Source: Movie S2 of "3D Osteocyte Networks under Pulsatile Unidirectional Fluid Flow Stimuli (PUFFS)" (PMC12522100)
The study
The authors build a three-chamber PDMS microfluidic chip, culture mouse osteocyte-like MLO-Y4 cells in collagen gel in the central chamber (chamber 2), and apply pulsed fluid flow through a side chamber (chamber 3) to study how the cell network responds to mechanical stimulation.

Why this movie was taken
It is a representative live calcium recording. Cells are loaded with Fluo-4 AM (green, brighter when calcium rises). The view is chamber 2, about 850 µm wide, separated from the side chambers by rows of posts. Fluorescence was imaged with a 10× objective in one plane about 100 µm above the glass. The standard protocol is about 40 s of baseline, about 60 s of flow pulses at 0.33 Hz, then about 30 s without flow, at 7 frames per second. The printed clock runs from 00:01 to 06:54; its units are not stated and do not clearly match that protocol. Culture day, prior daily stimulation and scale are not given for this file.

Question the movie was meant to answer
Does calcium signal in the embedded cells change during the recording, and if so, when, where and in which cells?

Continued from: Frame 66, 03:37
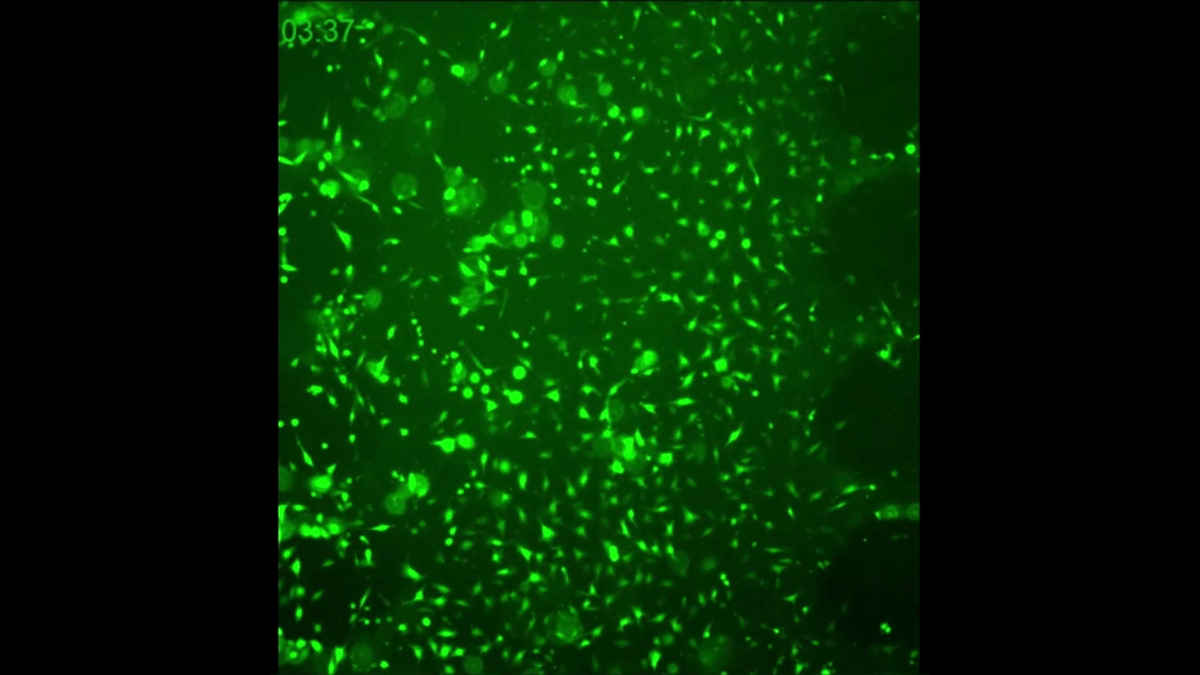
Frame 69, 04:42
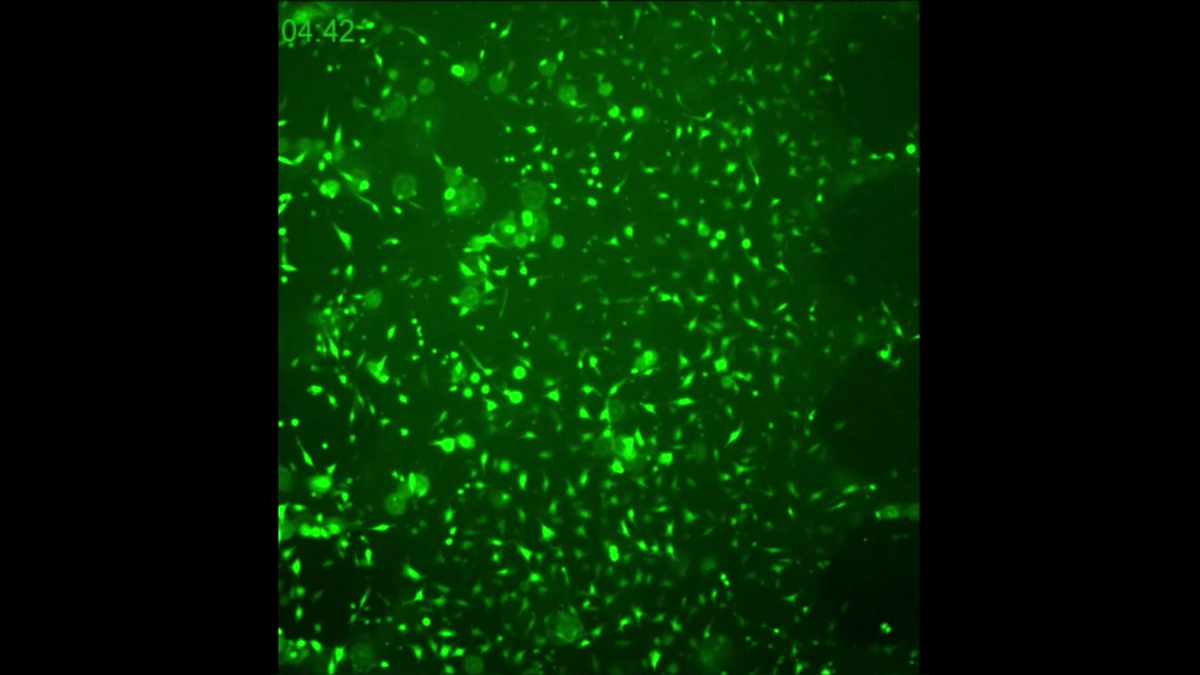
The calcium decline continues throughout the network as the clock advances from 03:37 to 04:42. The typical focused cell loses roughly a tenth of its Fluo-4 signal, and half of the cells lose more than that. Cells at the sparser and denser posts are now about one and a half times their starting level and cells in the middle somewhat higher. Focused spindle-shaped and angular cells dim along with the soft discs, so this is not just a loss of out-of-focus glow. The brightest cells, such as those in the tight rounded group, seem steadier.

Positions and outlines hold, so the collagen shows no new strain and focus is probably unchanged. Pumps outpacing a declining calcium entry and store release is the simplest reading, as the same cells had risen about threefold. The haze between cells drops by only about 5%, less than the cells do, so bleaching or dye loss can explain only part of the fall. No cell stands out as newly active; transients that rose and recovered within the clock step would be missed.

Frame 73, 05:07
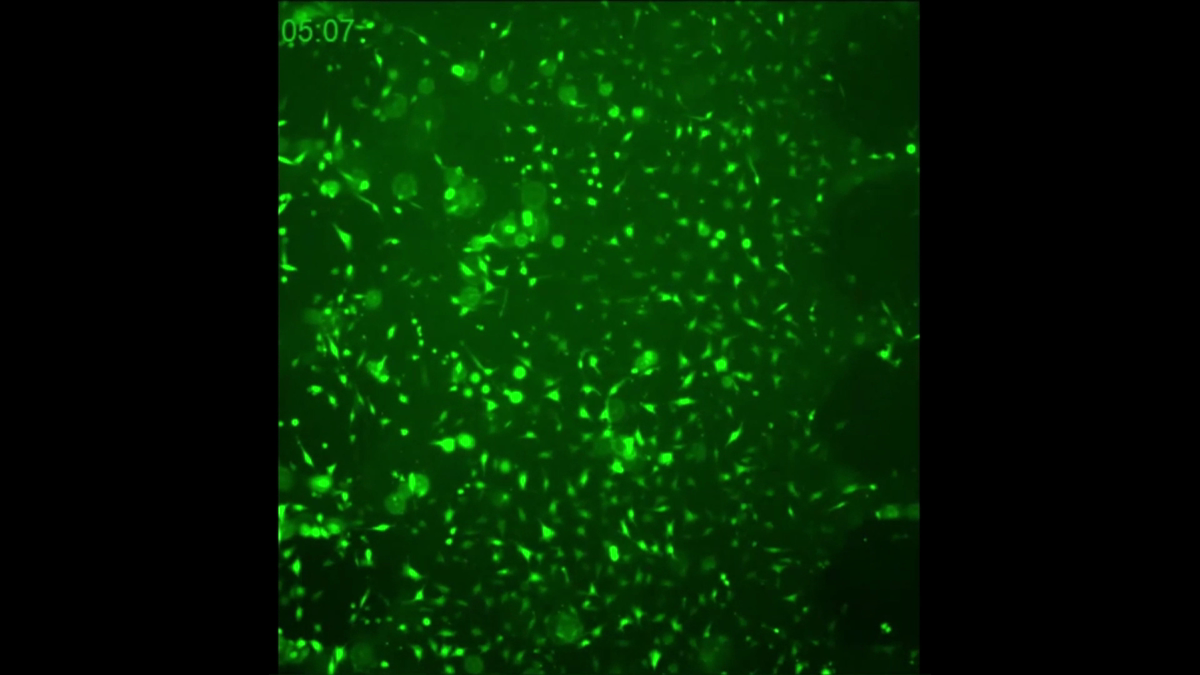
The osteocyte-like cells keep losing calcium signal, in two steps: one while the clock still reads 04:42 and one as it reaches 05:07. Together these remove nearly a fifth of the typical focused cell's Fluo-4 signal. Cells near the sparser posts are now close to their starting level, while those in the middle and at the denser posts remain slightly above it. Spindle-shaped, angular and soft cells all take part, and cells keep their positions and size, so the collagen shows no new strain.

The haze falls by only a few percent, so the extra loss in the cells probably reflects calcium being pumped back toward rest, with bleaching or dye loss adding to it. One cell goes the other way: near the denser posts, a soft out-of-focus disc that had dimmed brightens again by more than half at 05:07. That could be a late transient in one cell or that cell moving in depth. Its sharply focused neighbours do not brighten with it, so it does not visibly recruit them.

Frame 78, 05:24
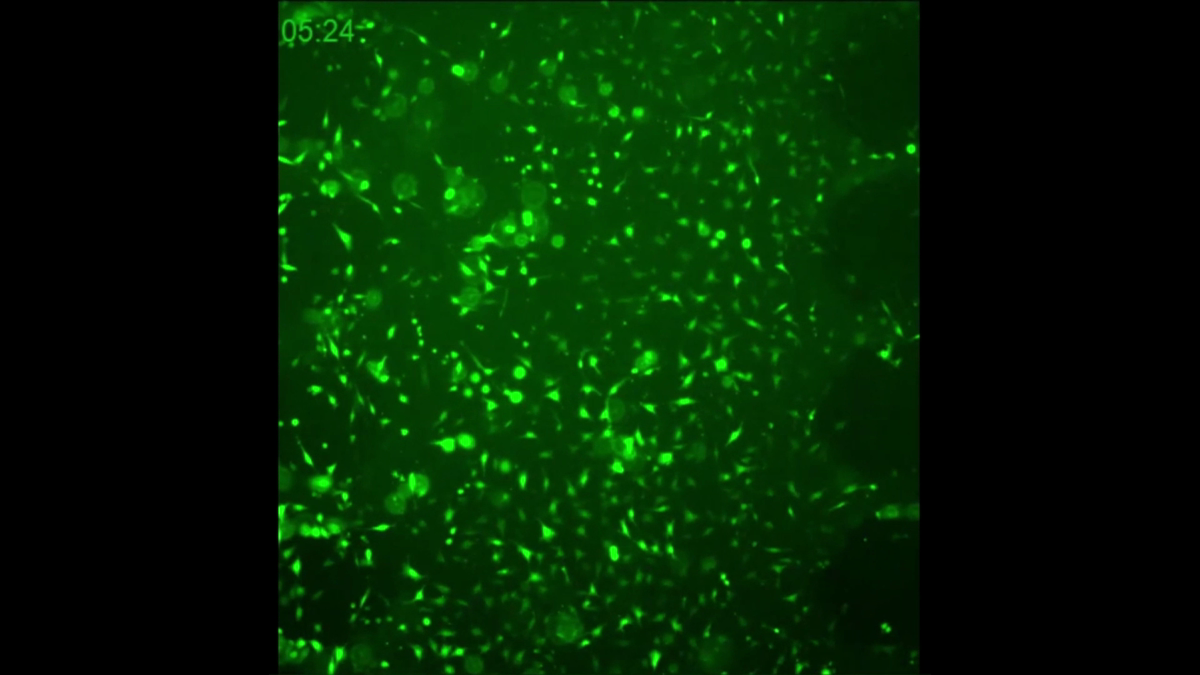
The calcium decline slows as the clock steps from 05:07 to 05:24. The typical focused cell loses only about 3-4% of its Fluo-4 signal, against about a tenth in each of the preceding steps. Cells near the sparser posts are now back at their starting level, and those in the middle and at the denser posts are about a fifth above it. A rapid fall that flattens near the starting level is what pumps would produce as cytosolic calcium approaches rest and less remains to clear.

The small remaining loss is shared by many cells and is about as large as the loss of haze, so bleaching or dye loss could now account for it. Positions and outlines hold. In other work, osteocytes under flow can show repeated calcium oscillations that depend on outside calcium, ATP and internal stores [PMC5859015]. No such second rise is seen in the network here. The soft disc near the denser posts that had brightened stays bright, but its neighbours do not join it. A spike completed within the clock step would be missed.

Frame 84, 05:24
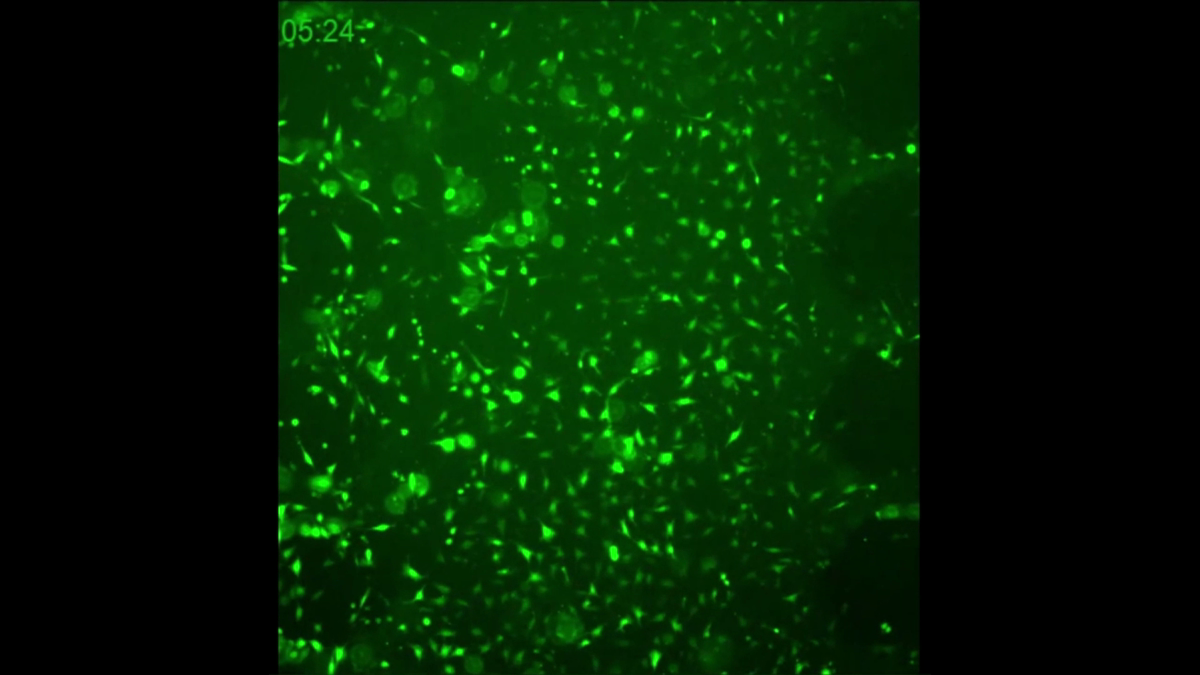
The osteocyte-like cells show no visible change in Fluo-4 signal in rounded, clustered or spindle-shaped cells, including the crowded cluster in the lower middle of the gel and the elongated cell whose process reaches down toward it.

The clock has not advanced and the picture appears to be held, so this stillness does not show that pumps have caught up with calcium entry, nor that close neighbours are failing to recruit each other through gap junctions or ATP. The picture does show where recovery stands: most cells are close to their starting signal, those in the middle a little above it, with outlines sharper than at the start. Flow status remains unknown.

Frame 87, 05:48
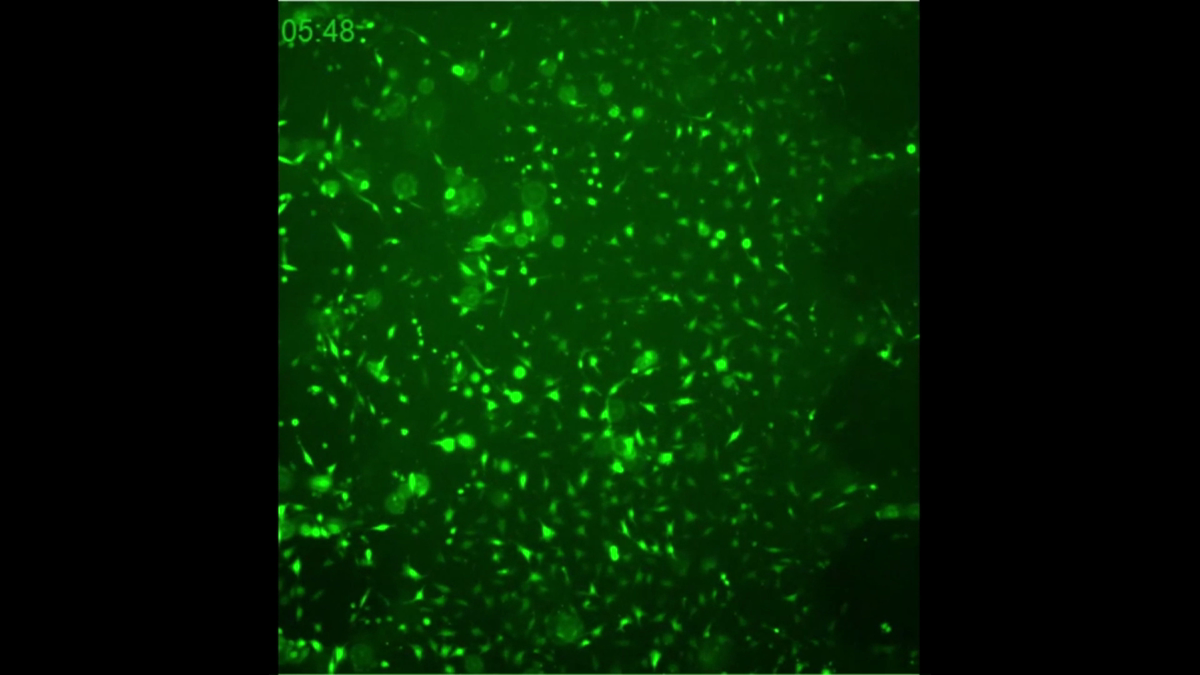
The osteocyte-like cells settle further toward their starting calcium signal, losing about 6% of Fluo-4 signal in two small steps, one as the clock moves from 05:24 to 05:48 and one while it still reads 05:48. The loss is shared by focused cells across the gel and is no greater than a little bleaching or dye loss could produce, though the last of the calcium clearance could also contribute.

Two cells depart from this. Near the denser posts, the soft out-of-focus disc that had brightened at 05:07 fades over both steps to a weak, diffuse patch while its sharply focused neighbours keep their shape. A rise and fall in one cell fits a late calcium transient, but a cell moving in and out of the focal depth would look similar. Near the elongated cell above the lower-middle cluster, a compact cell gains signal modestly in the second step, without its neighbours following. Neither shows a signal passing on through ATP or gap junctions, although a response completed within a step would be missed.

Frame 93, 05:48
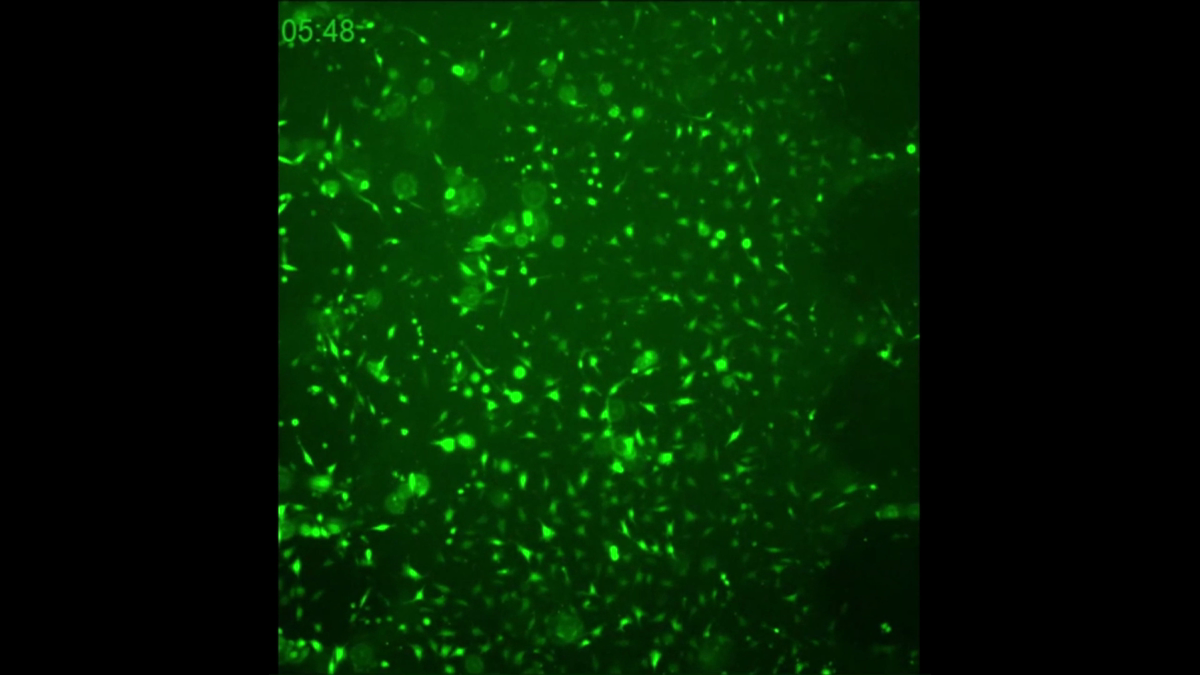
The osteocyte-like cells show no further change in Fluo-4 signal. The cells lined up in the narrow gaps between posts, the spindle-shaped cells along the post edges and the cells deeper in the gel all look the same, and the disc that faded stays faint.

The clock has not advanced and the picture appears to be held, so it cannot show whether border cells would respond to a new pulse, whether the collagen is being strained rhythmically, or whether spontaneous spikes occur. It does show that the earlier difference across the gel has largely gone: cells by the sparser posts, which rose first, are at their starting level, and those in the middle and by the denser posts are only slightly above it.

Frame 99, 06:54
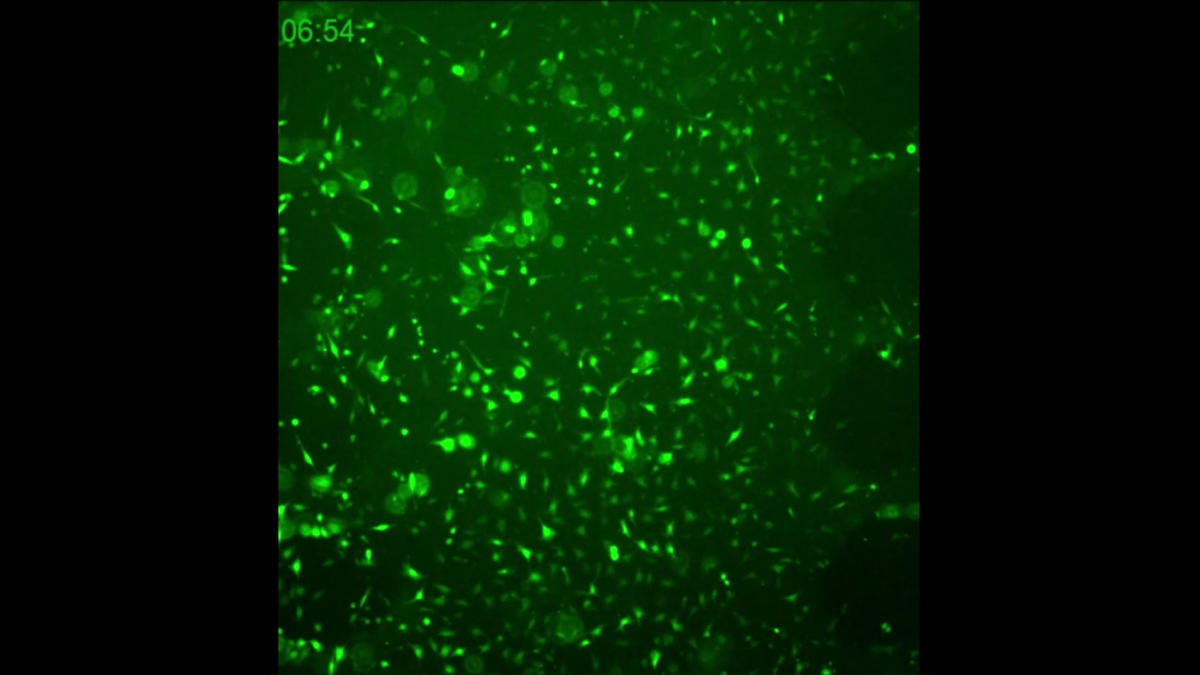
The osteocyte-like cells have nearly completed their return toward the starting calcium signal as the clock moves from 05:48 through 06:21 to 06:54. The typical focused cell loses about 5% at 06:21 and almost nothing at 06:54, leaving cells within about 15% of their starting Fluo-4 level in every part of the gel. A few soft discs and weak cells fade more. Positions and outlines hold, so small shared loss from bleaching or dye leaving the cells is as likely now as the last of the calcium clearance.

Over the whole movie, most focused cells rose about threefold between 01:21 and 02:16, beginning beside the sparser posts and reaching the denser posts last, then fell back in much the same order. Cell size and position changed little, so this is best read as a calcium response across the network, with some help from improved focus. What triggered it is not shown. Flow entering from the sparser side is plausible because the gel strained toward that side just before. Brief spikes between clock steps would have been missed.

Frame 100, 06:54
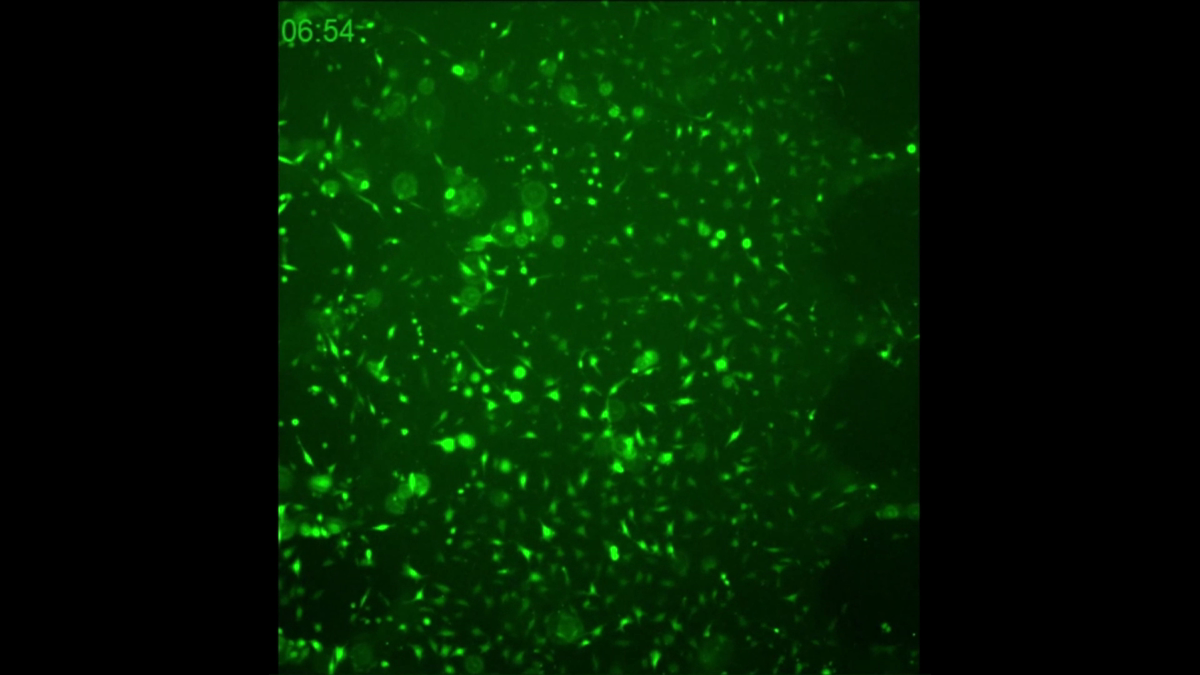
The osteocyte-like cells lose a last few percent of Fluo-4 signal, in a small step shared across the gel while the clock stays at 06:54. The tight rounded group, the bright pair beside it and the spindle cells around them keep their outlines and positions, so neither gel strain nor a focus shift explains it. The haze falls by a similar few percent, so bleaching or dye loss is sufficient, though a slight further fall in calcium is possible. One compact round cell below the middle gains a little without its neighbours following.

Most cells still retain dye, so widespread membrane failure does not explain their return to low signal. Their earlier rise shows that many could respond; whether they could do so again is unknown, because no later stimulus known to raise calcium, such as ATP or an ionophore, is shown.

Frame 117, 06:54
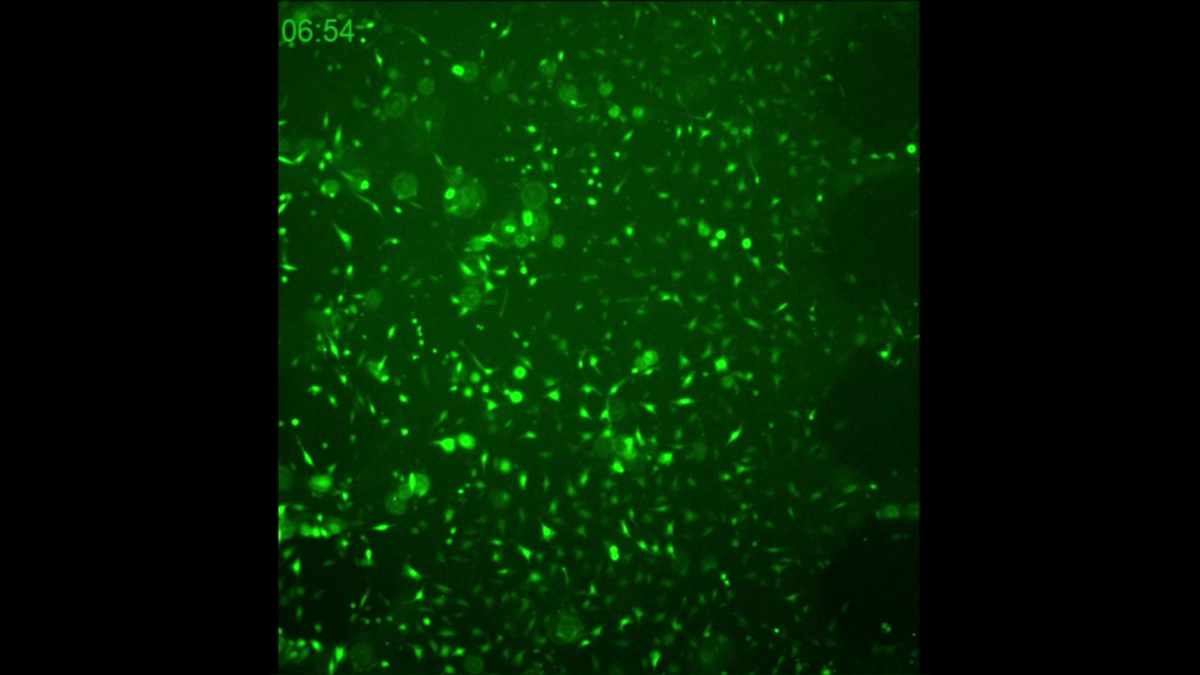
The osteocyte-like cells show no new calcium response in this stretch. In the crowded group left of centre, the compact bright cells, the spread cells below them and the broad out-of-focus discs overlapping them all keep their brightness and outlines.

The clock still reads 06:54 and the picture appears to be held, so the stillness says little about pumping, gap junctions or released ATP. The persistent differences in brightness are more informative. They remain after most cells have fallen back near their starting signal, so they fit differences in dye load, thickness or depth better than a shared response, although sustained high calcium in a few cells cannot be excluded.

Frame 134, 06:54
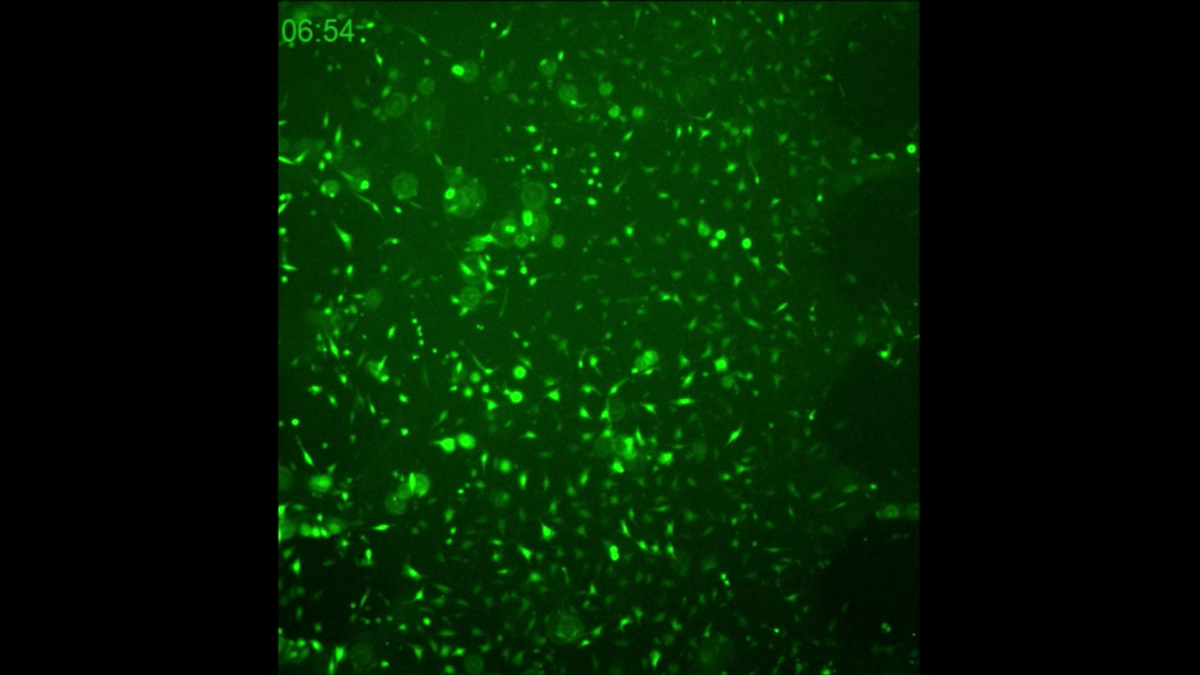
The osteocyte-like cells show no change: compact bright cells, spindle-shaped cells and broad out-of-focus discs all keep their Fluo-4 signal, outlines and positions.

Every lasting change in this movie has arrived as a step, with the picture then standing for many frames, so the file is probably holding one recorded moment here. The biological information lies in comparing successive pictures. Those follow a network-wide calcium rise and recovery, but too coarsely to show single spikes, their frequency, or the pumping that ends them.

